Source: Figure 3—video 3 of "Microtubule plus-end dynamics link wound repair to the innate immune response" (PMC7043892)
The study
The authors use a short 405 nm laser pulse (1–3 s) to wound the epidermis of living young adult C. elegans, immobilised with levamisole. They film membrane, cytoskeleton and signalling proteins, and test how microtubules relate to wound repair and the innate immune response. The main epidermis, hyp7, is a single large syncytium under the cuticle; wounds are made in its lateral part, to either side of the seam cells.

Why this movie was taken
It is part of the description of the microtubule network around a wound. The worm carries a GFP knock-in of the microtubule-associated protein MAPH-1.1 (MAP1), so bright lines report microtubules. No RNAi or other treatment is mentioned. Single greyscale panel; clock in min:s, from 00:06 to 30:00. Whether the clock counts from the laser pulse is not stated. The caption says an asterisk marks the wound site; none is seen in the first or last frame. Scale bar 5 µm.

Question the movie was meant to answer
Does the arrangement of microtubules in the lateral epidermis change after a laser wound, and if so where, when and how?

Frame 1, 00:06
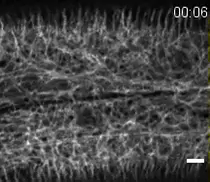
The lateral epidermis is at rest or has only just been wounded: its microtubules form a continuous network with no ring, gap or convergence that clearly marks an injury. GFP::MAPH-1.1 binds along microtubules, so it reports polymer and bundling rather than growing ends. In hyp7, one syncytial cytoplasm lies beneath the cuticle, and microtubules are known to arise largely from non-centrosomal sites, serving as scaffold and as tracks for organelles and signalling vesicles.

Two arrangements coexist here. Toward the dorsal and ventral flanks, microtubules run as regularly spaced, parallel circumferential bundles, probably where hyp7 thins over body-wall muscle. The thicker lateral cytoplasm holds a tangled mesh with some long oblique or lengthwise bundles. Microtubules skirt many small dark spaces, probably vesicles and other organelles. A narrow lengthwise zone poor in signal probably belongs to the seam or its border.

The laser pulse tests whether this mesh locally depolymerises, regrows or is redrawn toward damage, while the syncytium must close its membrane and signal. A signal-poor patch about 5 µm across beside the lengthwise zone could be a nucleus or fresh damage; a similar patch lies farther away, so neither can yet be called the wound.

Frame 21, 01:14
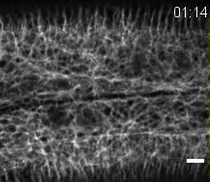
The syncytium is now wounded at two sites, one on each side of the lengthwise signal-poor zone, and each pulse removes local microtubule signal within seconds. The wounds are made one after the other. At 00:11 the lower site is marked and already depleted, while mesh at the upper site is still intact; a flash then fills the field, probably the second pulse, and by 00:15 the upper site is marked and depleted too. When the asterisks go, at 00:31, each wound is a dark patch roughly 4-6 µm across, and both persist with little change to 01:14. The pulse probably severed or depolymerised microtubules there, perhaps helped by calcium entry, but bleaching of GFP::MAPH-1.1 could contribute.

The damage stays confined: microtubules remain dense close to each patch, and the circumferential bundles at the flanks persist. Mesh details differ across the field after 00:06, so a small focus shift is likely. No ring or radial array has formed at either wound, so recruitment, if it comes, is slower than the initial loss.

Both earlier candidate patches predate these wounds and persist beside them, so they are probably nuclei.

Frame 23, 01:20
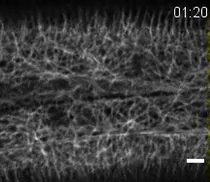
The two wounds remain poor in microtubules, and the syncytium shows no convincing regrowth or recruitment toward them. Mesh details change abruptly across the whole tissue between 01:17 and 01:20, including far from both wounds, after almost no change in the preceding 3 s. New oblique bundles several micrometres long appear at once, too much for polymer growth in that time, so the focal plane has most likely shifted, and the overall dimming cannot be read as depolymerisation.

The new plane is still informative. Filaments now cross or crowd into the two presumed nuclei, as expected if the focus has moved to the microtubule layer above or below them, probably toward the cuticle. The wound patches stay dark in this plane too, which suggests that the laser removed or bleached GFP::MAPH-1.1 signal through more than one level of the cytoplasm. Some oblique bundles pass near the wound on the upper side, but they probably belong to the newly focused layer, and neither wound has a ring or radial array.

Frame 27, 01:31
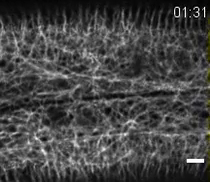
The wounded syncytium still shows no net repair response in its microtubules: both wounds stay depleted, with no ring, radial array or ingrowing bundles, about a minute after they were marked. The wider network is intact. At 01:25 the mesh looks very different throughout the tissue, yet by 01:30 many of the same bundles are back, including the oblique ones beside the upper wound. Polymer would not disassemble and regrow along the same paths in 5 s, so the animal or the focus probably moved briefly.

That excursion gives a different section of the same cytoplasm. The presumed nucleus beside the lower wound becomes rounder and faintly grainy, whereas the wound stays darker and irregular, which strengthens the distinction between them. The signal-poor line appears as a long, nearly continuous gap between two microtubule domains, probably a seam border. The dense fine mesh along it brightens in step with focus, so it is not evidence of recruitment.

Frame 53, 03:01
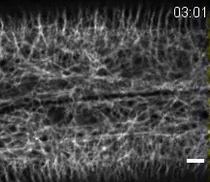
The wounded syncytium is remodelling its microtubules across the lateral cytoplasm, but not yet toward the damage. Unlike the earlier abrupt jumps, these changes build over tens of seconds while the seam-side gap and many flank bundles keep their positions, so much of this is probably real bending, sliding and turnover, with some focus drift.

The clearest case lies about 10 µm from the upper wound: a kinked oblique bundle straightens and extends toward the seam, while the lengthwise bundle it meets loses continuity. By 03:01 microtubules arch around a dark, round space there, probably an organelle or vesicle pushing them aside or moving into the plane. Far from the lower wound, a bundle junction briefly looks star-shaped, then becomes a straighter oblique track; such convergence away from injury is not evidence of recruitment.

Both wounds remain depleted. The lower looks slightly more compact, and faint mesh borders the upper, possibly the start of ingrowth, but neither has a ring or radial array.

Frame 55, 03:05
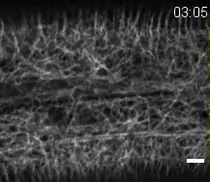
The syncytium shows no repair response in these 4 s; a slightly different layer of the same network has come into view. The dense mesh along the seam fades and its dark gap becomes less continuous, while the long bundle on the lower side sharpens and looks more continuous. Many flank bundles keep their positions. A bundle roughly 4 µm long appears about 10 µm from the upper wound, and a longer filament passes between the lower wound and its neighbouring nucleus. Building either in 4 s would need about 1 µm/s or more, faster than typical microtubule growth in other cells, so both were probably already there.

This layer exposes a smooth, filament-poor strip beside the gap, probably seam-cell cytoplasm or the seam's edge. Microtubules still arch around the dark, round space, supporting a real obstacle such as an organelle. Both wounds remain depleted, without a ring or radial array, and the faint mesh bordering the upper one gives no clear sign of ingrowth.

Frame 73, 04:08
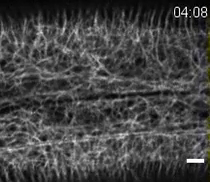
Four minutes in, the syncytium begins to refill both wounds with microtubules, while it keeps rearranging its network across the lateral cytoplasm. The upper wound leads. Its margins gain mesh from about 03:20, and by 04:08 the most depleted part is a rounded core about 2.5 µm across at the marked site. Signal around the lower wound rises more slowly; by 04:08 it is less uniformly dark and fine filaments cross its edges. The lower wound's neighbouring nucleus also gains mesh, so focus could explain part of that change. No ring or radial array surrounds either site, and the long curved bundles that become clearer from the upper flank pass beside the damage rather than converging on it.

The smooth strip beside the seam gap regains lengthwise filaments, with much of the change already present by 03:18. Such broad recovery, after the whole tissue dimmed at 03:08, suggests a return of focus to the filament layer rather than regrowth.

Slower changes elsewhere are more likely real. The arch around the round dark space is lost by 04:08, leaving a straighter oblique bundle that runs toward the seam; an organelle probably moved away, or left the focal plane. The star-shaped junction far from the lower wound recurs, then loosens, as expected of shifting bundle crossings.

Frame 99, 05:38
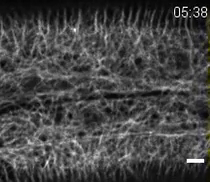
The syncytium is now refilling both wounds with microtubules, without yet building a ring or radial array. At 04:08 the lower wound was a loose dark patch about 5 µm across. By 05:38 it is a narrow slot, with fine mesh occupying much of its former area. The neighbouring nucleus stays round and depleted through most of this interval, so focus alone explains the narrowing poorly. The upper wound refills on the same schedule: mesh around it regains the ordinary tissue level by 05:38, leaving a sharp, round core about 2.4 µm wide that stays empty at the marked site.

Microtubules probably grow or slide in from the margins, although fresh GFP::MAPH-1.1 binding to surviving, bleached polymer would look similar. Growth is plausible, because plus ends advance at about 0.35 µm/s in adult lateral epidermis (PMC5053806), fast enough to cross these few micrometres many times over.

Away from the wounds, the oblique bundle leading to the seam kinks, then shortens into a small branched junction. Part of the long lower bundle fades progressively while the rest persists, and short transverse bundles cross its path. This suggests turnover or bending, with some focus drift. The flank bundles remain largely in place.

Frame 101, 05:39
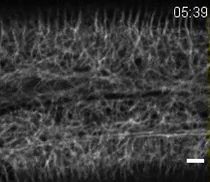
The syncytium shows no new repair step in this second; a different layer of its network has come into view. GFP::MAPH-1.1 signal drops across the whole tissue in one step and then holds steady, with fine filaments redrawn both near and far from the wounds. Microtubules could not depolymerise and regrow everywhere that fast, so focus has probably shifted.

The new layer offers a useful check on the lower wound. Its neighbouring nucleus loses its clear outline as mesh crosses it, while the wound persists as a narrow dark slot, with filaments still occupying much of the formerly depleted area around it. Infill visible in this second layer modestly supports real refilling, although it does not show when that layer filled. No ring or radial array surrounds the slot.

The long lower bundle now resolves into two nearly parallel strands, probably neighbouring bundles already present, while lengthwise filaments beside the seam gap fade with the focus change.

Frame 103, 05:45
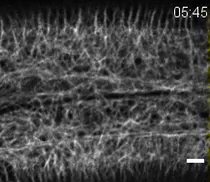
The syncytium takes no new repair step in these 6 s, and its microtubule network comes back into view after a brief loss of signal. GFP::MAPH-1.1 dims everywhere at 05:42, flank bundles and lateral mesh alike, then recovers by 05:45 with many of the same bundles in place. Depolymerisation and regrowth could not restore them along the same paths in 3 s, so focus or detection probably changed.

The lower wound persists through all three views as a slot roughly 2 µm wide and 5 µm long, with fine mesh close to its edges. Its neighbouring nucleus meanwhile regains a rounded, grainy outline. A slot still narrow when the nucleus is clear again supports real refilling since 04:08, though recovery of bleached signal is not excluded. A short filament stands out beside a small dark space next to the slot, but it is too isolated to suggest recruitment, and no ring or radial array has formed.

The seam gap sharpens again, and one strand of the lower bundle fades, both consistent with a focus shift.

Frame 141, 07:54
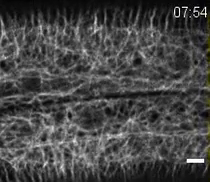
The syncytium goes on refilling both wounds, and at the upper one microtubules begin to gather above the ordinary level. There the empty round core, about 2.5 µm wide, holds its place at the marked site. From about 06:44 short, bright filaments border it on the flank side, and by 07:54 bundles from the flank run to it. This partial collar is already slightly richer than the thin microtubule outlines of nearby nuclei, so it is probably the start of recruitment rather than a chance crossing.

The lower wound refills unevenly and has no collar. The slot stays dark, and looks slightly broader, until 06:30. By 06:50 its long ends have filled with mesh, and by 07:54 a blurred, rounder patch about 3 µm across remains. The neighbouring nucleus stays clear and is larger in outline at the end, so focus alone poorly explains the shrinkage. Microtubules probably grow or slide in from the margins, although recovery of bleached GFP::MAPH-1.1 remains possible.

The wider network also keeps remodelling. The long lower bundle becomes nearly continuous around 06:50-07:10, then partly fragments. Late in the interval, curved microtubules outline the nucleus far from the lower wound, where a straighter circumferential bundle had run. Beside the seam gap, a dark oval within the smooth strip sharpens between lengthwise bundles, probably a seam-cell nucleus.

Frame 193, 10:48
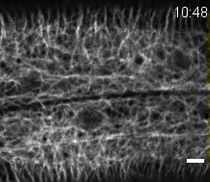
The syncytium keeps drawing microtubules in around both wounds, more strongly at the upper one. There the empty core stays fixed at the marked site and about 2.5 µm wide, while the short, bright filaments around it multiply; by 10:48 the collar holds about 1.4 times the ordinary tissue signal. No nucleus or organelle-sized gap in this field has a comparable border, so the site is recruiting or bundling microtubules.

The lower wound narrows further but does not disappear. The patch that was still about 3 µm across at 07:54 shrinks to a core of about 2 µm by 10:20, and by 10:48 fine mesh closes in on it. The core remains dim at the marked site, and a second, smaller dark space persists between it and the nucleus, probably an organelle. The nucleus stays recognisable throughout, so a simple focus change explains the narrowing poorly, though recovery of GFP::MAPH-1.1 signal could contribute. Mesh around this core is only slightly richer than elsewhere, and it has no ring yet.

Microtubules also curve around the nucleus, cradling its lower side at 09:50 and outlining it more fully by 10:20, probably because it is a solid obstacle. Beside the seam gap, the oblique bundle fragments by 08:50 and gives way to fine mesh, while the neighbouring lengthwise bundle becomes more continuous, suggesting turnover or sliding.

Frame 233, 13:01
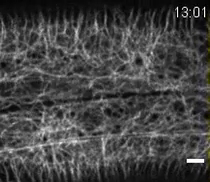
The syncytium now holds a collar of microtubules around the upper wound. Its empty core, a little over 2 µm wide, stays at the marked site inside bright, short filaments, clearest around 11:10, and by 13:01 longer bundles also converge on it from the flank and from the seam side. The collar is denser than the rim of any nucleus here, which suggests that microtubules are captured, bundled or stabilised at the wound margin.

The lower wound follows behind. Its core, about 2 µm wide, persists beside the nucleus while the surrounding mesh thickens from just above the ordinary level at 11:00 to about 1.3 times it by 13:01. The enrichment is a broad patch extending from the core toward the flank, not yet a ring. The two wounds, made seconds apart, are therefore progressing at different rates.

Elsewhere, microtubules cage the nucleus until 12:38, then mesh crosses it at 13:01 as the seam strip turns smooth, which suggests a focus shift. The lower long bundle, broken at 11:30-11:57, regains signal by 12:18-12:38, so its continuity at 13:01 probably combines real rearrangement with focus. A bundle arching over the presumed seam nucleus also becomes a longer, smoother curve.

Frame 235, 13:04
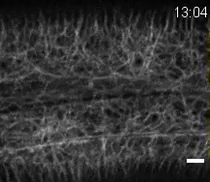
The syncytium shows no new repair step in these 3 s; its network has come into view in a slightly different layer. GFP::MAPH-1.1 signal falls across the flanks, lateral mesh and seam border together, while the long lower bundle and many flank bundles stay in place. Such uniform dimming fits a focus shift rather than depolymerisation.

The new layer gives a useful test of the array at the upper wound. Its core stays put at the marked site, now set in a dim halo, with bundles still flanking it and running in from the flank. The array therefore probably has some depth and is not a chance crossing of filaments. Curved microtubules now also outline rounded spaces roughly 4-5 µm across about 10 µm away, probably nuclei or large organelles. An outline alone is thus not specific to damage; what sets the wound apart is the denser collar.

The lower core also remains visible as a small dark spot at its marked site, with no sign that the larger depleted patch reopens.

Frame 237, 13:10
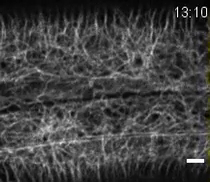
The syncytium takes no clear repair step in these 6 s. Its GFP::MAPH-1.1 signal recovers across the flanks, lateral mesh and seam border together by 13:07, with many of the same bundles in place, so the dimming at 13:04 was not depolymerisation; focus or detection changed.

At the upper wound, the core of about 2 µm holds its position in all three views. Its surroundings regain a bright collar at 13:07, but by 13:10 the flanking bundle is less continuous and the collar more diffuse. The core is therefore a stable feature of the wound, while the apparent completeness of its collar depends partly on depth.

On the lower side, a dense patch of fine mesh stands out about 6 µm from the lower wound's core, toward the flank, already faintly visible at 13:04. It is probably a real local richness in microtubules, and it borders the damage, but it has no ring or radial centre; the core itself stays dim beside the nucleus.

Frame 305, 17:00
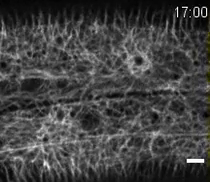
The syncytium now concentrates microtubules into a distinct ring at the upper wound and assembles a looser collar at the lower one. At the upper wound, bundles from the flank already run to the collar at 13:50. The collar is more rounded at 14:30, irregular at 15:10-15:41, and by 17:00 a nearly continuous, dense band about 7-8 µm across, with peak signal about 1.8 times the tissue level, around a core that has not narrowed. Nuclei in this field have only thin outlines, so the ring is specific to damage. Microtubules probably grow or slide in and are held there; in worm epidermis, actin rings are known to form around wounds and close them (PMC7855202).

At the lower wound, the core of a little over 2 µm stays beside the nucleus while the surrounding mesh thickens. Short filaments frame it on several sides from about 15:50, and by 16:53 a bright crescent hugs the side away from the seam; at 17:00 the collar is again more diffuse. Dense fine mesh also persists between this core and the flank, with bundles fanning out below, so enrichment spreads well beyond the margin itself.

From 15:10 the hyp7 nucleus and the oval spaces in the seam strip, probably nuclei, sharpen together, suggesting focus drift. Both enriched areas outlast it, so focus alone does not create them.

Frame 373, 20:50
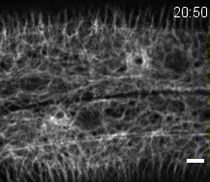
The syncytium now has a clear microtubule ring at each wound. At the lower one, the loose collar tightens within 40 s into a narrow, bright band around the 2.3 µm core beside the nucleus. It is complete by 17:37, brightest from 18:17 to 19:30, then loosens on its seam side and is uneven by 20:50, when the core is about 1.9 µm wide. The upper ring persists and still brightens slightly, but its core stays just above 2 µm and the bundles reaching it from the flank become less distinct.

The lower band also moves inward: its densest part lies about 2.5 µm from the core's centre at 17:00 but about 1.6 µm by 18:00, so microtubules close up on the margin as they thicken. Nuclei widen and sharpen as focus drifts deeper, which could explain the fading bundles and part of the loosening, but not a collar this selective.

Microtubules are probably captured or stabilised at the wound margin, where they could deliver vesicles and signalling proteins or support actin closure; neither is visible here. Meanwhile a long oblique bundle assembles or slides into place along the seam from 18:57.

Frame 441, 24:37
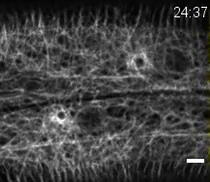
The syncytium maintains a microtubule ring at both wounds and consolidates the lower one. That collar, uneven at 20:50, fills in on its seam side by 22:04. Its brightest part then sits away from the seam until 23:20, and by 24:00-24:37 a compact, nearly complete ring surrounds a core about 2 µm wide, with short filaments splaying outward. The neighbouring nucleus stays recognisable throughout, so focus alone explains this poorly. Microtubules are probably being captured or bundled at the margin, though denser GFP::MAPH-1.1 binding would look similar.

The upper ring also persists, rounder from 22:40, with fine filaments radiating toward the flank at 23:20. Its core does not clearly shrink, so microtubule enrichment is not matched by visible closure here. The cores may mark unhealed damage or a scar; this marker cannot show whether the membrane has sealed.

Elsewhere turnover or sliding continues: the oblique seam bundle gives way to a straight lengthwise one, and the long lower bundle loses continuity midway as oblique filaments cross it.

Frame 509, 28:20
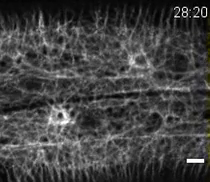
The syncytium holds microtubules at both wounds, but the two arrays now diverge. The lower collar is reshaped and keeps its high signal: microtubules concentrate on its side away from the seam at 25:10-25:50, then spread toward the nucleus and seam by 26:27. By 28:20 they form a dense, angular collar with strands running outward, around a core about 1.6 µm wide, narrower than the 2 µm at 24:37. Such shifting within a fixed ring suggests that the margin keeps capturing or bundling microtubules that themselves turn over or slide; the narrowing is close to the resolution of the image, so it does not establish closure.

The upper wound instead begins to fill. Its collar weakens slightly from about 25:00 and becomes polygonal by 27:05, while signal in its core doubles, from about 0.4 to 0.8 of the tissue level. The core does not narrow as it fills. Nuclei nearby stay equally dark over the same minutes, so a general focus shift explains this poorly; microtubules are probably entering the healing site, though a local tilt of the wound out of the plane would look similar.

Away from damage, the long lower bundle regains continuity by 26:27. From 27:05 a curved microtubule bundle extends around a dark space roughly 5 µm wide, probably a nucleus or large organelle; it lacks the wounds' dense collar.

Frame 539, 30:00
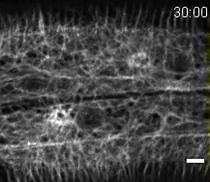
The syncytium still holds microtubules at both wounds half an hour in, in different states. The lower collar stays as bright as at any time, about twice the tissue level, around a core of about 1.5 µm; only its shape changes, as the dense, angular band opens by 29:27-30:00 into a patchier mesh with short strands reaching outward. At the upper wound the outline is recognisable at 29:10-29:27, but by 30:00 it is a cluster of short, bright segments around small gaps, and signal in the former core has reached the ordinary tissue level. Nuclei have not brightened in step, so the upper site has probably been filled by microtubules as its ring is remodelled, although a local change of depth remains possible.

Microtubules also frame the large dark space beyond the upper wound by 30:00, probably a nucleus, with thin bundles rather than a dense collar.

Over the whole movie, signal is lost within seconds, the margins begin to refill after about 3-4 minutes and regain the ordinary level by about 6, and enrichment then builds gradually into rings by 17-18 minutes, confined to the wounds while the flanks keep their circumferential order. The slow build-up suggests a role in later repair or transport rather than immediate sealing, which MAPH-1.1 cannot report.

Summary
Hyp7 is a syncytium whose microtubules, reported by GFP::MAPH-1.1, form a tangled lateral mesh, a few long bundles, and circumferential bundles at the flanks. At 00:06 this network shows no wound. The lower site is depleted by 00:11 and the upper by 00:15, leaving patches of about 4-6 µm on either side of the seam, through severing, depolymerisation or bleaching. From about 03:20 mesh refills both margins, and by about 06:00 only an empty core remains at each marked site: round and about 2.5 µm wide at the upper, slot-like at the lower until it shrinks to 2 µm by 10:20. Microtubules then gather above the ordinary level, at the upper core from about 06:44 and at the lower from about 12 minutes. The upper ring is distinct by 17:00 and the lower by 17:37. The lower collar stays about twice the tissue level to 30:00, while the upper one weakens and its core fills from about 25:00. Microtubules are probably captured, stabilised or bundled at the margins. The lateral mesh keeps remodelling and the flanks keep their circumferential order. Abrupt tissue-wide changes, as at 01:20 and 05:39, are probably focus shifts.

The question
Yes: microtubule arrangement changes locally at both wounds, in three steps. Signal is lost within seconds (00:06 versus 00:11-00:15), stays low to 03:05, refills toward the core by 05:38, and builds into a collar that is partial at the upper wound at 07:54 and a ring at both by 17:37. Nuclei never gain a comparable border. The movie answers where and when clearly, but how only partly: growth, sliding, bundling and denser MAPH-1.1 binding cannot be separated here. Other movies of the study favour growth. With tubulin labelled, filament tips extend from the margin into a depleted wound, and EBP-2, which marks growing ends, rises around wounds from about 3 to 6 minutes while a control area stays flat. Focus drift and possible bleaching limit exact timing, and levamisole, used here, is reported to inhibit microtubule dynamics in this tissue (PMC5053806), so the response may be slowed. Neither membrane closure nor necessity for repair is shown, although loss of the minus-end protein PTRN-1 delays wound closure (PMC5053806).

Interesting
1. The two wounds were made seconds apart, apparently in one syncytium, yet the lower one lags by about 3 minutes in gaining a collar. Its initial gap was slightly larger. Local damage, rather than a syncytium-wide clock, may set the timing. Confidence is moderate, with only two wounds. Test: deliver graded paired pulses and image z-stacks with a calcium sensor.

2. Enrichment and closure of the gap are uncoupled. The upper core keeps a width of about 2.4 µm for some 20 minutes inside a strong ring, then fills without narrowing; the lower narrows only from about 2.3 to 1.6 µm between 17:00 and 30:00. In another movie of the study an actin ring closes within about 10 minutes with most microtubules outside it, so these cores may be packed with actin or scar. Confidence is moderate for the measurements, low for their meaning. Test: co-image membrane, actin and vesicle markers, and depolymerise microtubules before or after ring formation.

3. The flanks keep their circumferential order for 30 minutes, although on the upper side their pattern changes over 5-10 minutes as much as the lateral mesh does. The flank may be a steady pattern of renewed bundles rather than a set of stable ones; growing ends are abundant there too (PMC5053806). Confidence is low, because focus drift also erodes the match. Test: photoconvert tubulin and track EBP-2 comets in both regions; this would also separate new growth from sliding at the rings.

